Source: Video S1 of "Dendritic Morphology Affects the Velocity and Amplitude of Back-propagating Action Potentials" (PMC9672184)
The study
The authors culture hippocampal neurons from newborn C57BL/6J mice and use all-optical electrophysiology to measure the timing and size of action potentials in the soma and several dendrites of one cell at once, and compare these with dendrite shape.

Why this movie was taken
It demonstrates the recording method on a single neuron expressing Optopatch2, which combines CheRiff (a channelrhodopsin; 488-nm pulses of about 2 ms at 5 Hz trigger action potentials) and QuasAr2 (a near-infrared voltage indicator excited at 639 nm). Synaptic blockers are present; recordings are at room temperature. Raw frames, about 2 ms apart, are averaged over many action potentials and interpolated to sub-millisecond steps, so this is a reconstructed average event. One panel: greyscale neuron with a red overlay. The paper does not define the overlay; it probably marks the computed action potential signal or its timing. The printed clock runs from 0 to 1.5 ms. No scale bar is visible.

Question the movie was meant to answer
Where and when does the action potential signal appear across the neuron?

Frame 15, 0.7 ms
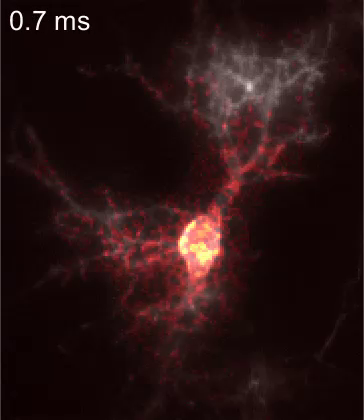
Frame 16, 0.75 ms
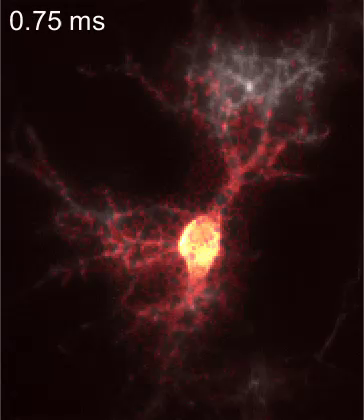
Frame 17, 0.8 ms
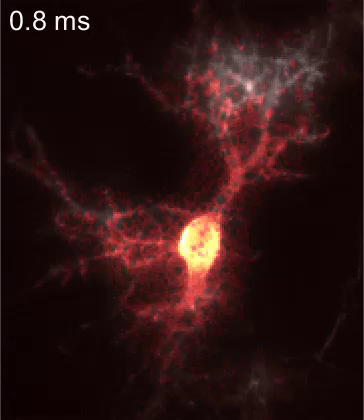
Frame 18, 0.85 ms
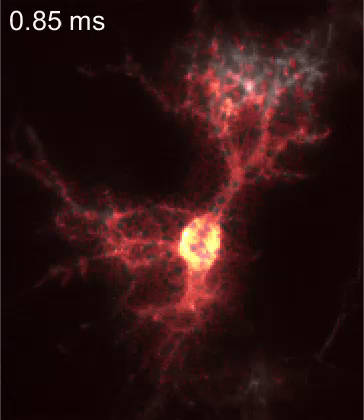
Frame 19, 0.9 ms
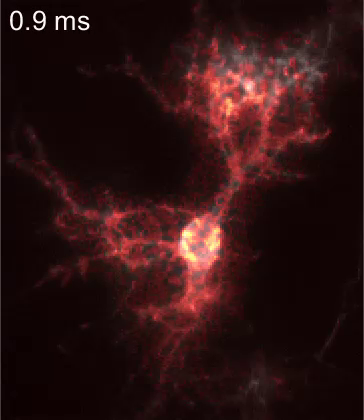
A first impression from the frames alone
Tuft timing does not follow limb calibre: the thick far-side limb is marked early, but the tuft beyond it is marked last. Seen: at 0.7-0.8 ms the thick far-side limb is at least as continuously marked as the thinner flank-side limb. The flank-side tuft then leads (strong by 0.85-0.9 ms), and the tuft beyond the thick limb fills at 1.05-1.1 ms and holds signal to about 1.3 ms. Established: a thick cable alone should conduct faster. Inference: the spike may enter the thick limb promptly and then be held up at its far end, where many fine branches load it at once, or where sodium channels are sparse or A-type potassium channels dense. Sister territories of one tuft would then reach the same spike phase up to about 0.3 ms apart, a possible basis for branch-specific timing. Limb-to-branch connections inside the dense tuft cannot be traced with certainty.

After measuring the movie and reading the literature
Late tuft corner is partly just farther away
In this one averaged recording of one nerve cell, the spike signal reaches one side of the dendritic tuft about a tenth of a millisecond after the other; greater distance explains much of the delay, about 0.05 ms is left over, and nothing shows a thick limb holding the spike up.

When a neuron fires, the spike also travels backwards into its dendrites. Here it climbs one trunk, passes a fork and fills a dense tuft. The first reader saw a thick far-side limb marked early but the tuft beyond it last, and proposed that the spike is held up at the limb's end. The deciding tests, single-trial timing, 3D tracing and channel block, cannot be run: this is one averaged event from one cell.

The order is real in that event. Both limbs are marked at about 0.87-0.88 ms, the flank-side tuft at 1.00 and the far-side tuft at 1.10 ms; the right side is later in 7 of 7 tuft strips compared within the same image rows, by 0.05-0.13 ms. The claimed 0.3 ms appears only between extremes.

The paradox of calibre is not established. After blur the far limb is 9.5-10.8 pixels wide, a single flank strand 9.5, merged flank strands 14-18. The late glow is not a long spike: pixels outside the soma flash for about 0.20-0.25 ms, whereas optical spikes last milliseconds.

Distance explains much of the difference. Limb identity alone accounts for 10% of timing variance, with path length 56%. But distance does not explain all of it. Matching row and path together leaves 0.051 ms (0.020-0.081), positive in 11 of 15 bins, and the far route is slower per pixel. This remainder depends on flat tracing, varies threefold with settings and reverses near the fork. A gradual difference between routes is therefore plausible but unproven.

An abrupt hold-up fits poorly. No jump appears at four tested positions along the far route, although planted delays of 0.1 ms are recovered every time; a delay near 0.05 ms could escape. Sodium and potassium channel explanations are untested.

The source paper already displays the pattern: its delay map shows the late upper-right tuft, and Fig. 1H plots this very limb, slower over its last points. It reports fluctuating velocity, exceptions to the diameter rule, slowing beyond branch points, slowing with more branch levels in models and slower spiny dendrites. The parts read do not compare the two territories. The nearest other paper opened, PMC8979587, links elaborate branching to smaller spikes, not to timing.

Verdict: the sequence is there, smaller than stated, largely graded with distance and already mapped. What is left is about 0.05 ms of unknown cause in one event.

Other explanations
1. A real, gradual route difference of about 0.05 ms (finer calibre, more spines or more branching on the far side); about 30%. For: joint matching and slopes, same-row order in 7 of 7 tuft strips. Against: 2D limb-to-branch links are ambiguous, the matched lag varies threefold with tracing settings and reverses proximally, one averaged event.
2. Measurement or reconstruction makes the remainder; about 13%. For: 2.15 ms frames under rolling shutter with no row correction in the passages I read or in the Fig. S1 flow chart; haze between limbs carries limb-like timing, 0.846 ms. Against: the difference remains within rows.
3. Abrupt hold-up at a thick limb's end (load, sparse sodium or dense A-type potassium channels); about 2%. For: Fig. 1H slows over its last points on this limb, and the paper's model shows local slowing at an equal-diameter branch point (Fig. 6D). Against: no jump, and planted jumps of 0.1 ms are detected; slope 3.30 then 3.32 us/px; limb not shown to be thick. Channels are untested.

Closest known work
Nearest: PMC9672184 (opened; source). Same: delay map of this cell, timing along the far-side limb, slowing after branch points, sister branches diverging, exceptions to the diameter rule. Differs: the two tuft territories are not compared in the parts read.
PMC8979587 (opened, passages only): more elaborate sister branches have lower impedance and smaller back-propagating spikes in layer 2/3 cells. Same idea of branch loading; differs in measuring amplitude and calcium, not sub-millisecond territory timing.
PMC3812867 (not opened; abstract opening): back-propagation delays in layer 5 apical dendrites under different stimulation.
PMC4117813 could not be opened and is not used.
Left as new: at most the size of the matched difference, about 0.05 ms in one averaged event.

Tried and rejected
- Single-line traces: swings of about 0.1-0.2 ms, so branch pixels were pooled.
- Brightness duration as spike duration: rejected, flash width nearly constant outside the soma.
- Abrupt left/right step: four positions with planted controls. At x=245 the unplanted estimate is slightly negative (-0.033; -0.056 to -0.007), i.e. opposite to the claim; at the others the interval spans zero. This small bias hides planted steps of 0.05 ms at x=245 and 255.
- Hold-up along the far limb: four positions with planted controls.
- Rolling shutter as the whole cause: rejected by same-row differences.
- Distance as the whole cause: rejected by the joint match and slopes within this averaged event.
- Four path-cost settings: remainder changes about threefold; its sign beyond 95 px is stable.
- Speeds in micrometres not derived: scale bars and the 50 um axis of Fig. 1G-H seem to differ about twofold by eye.

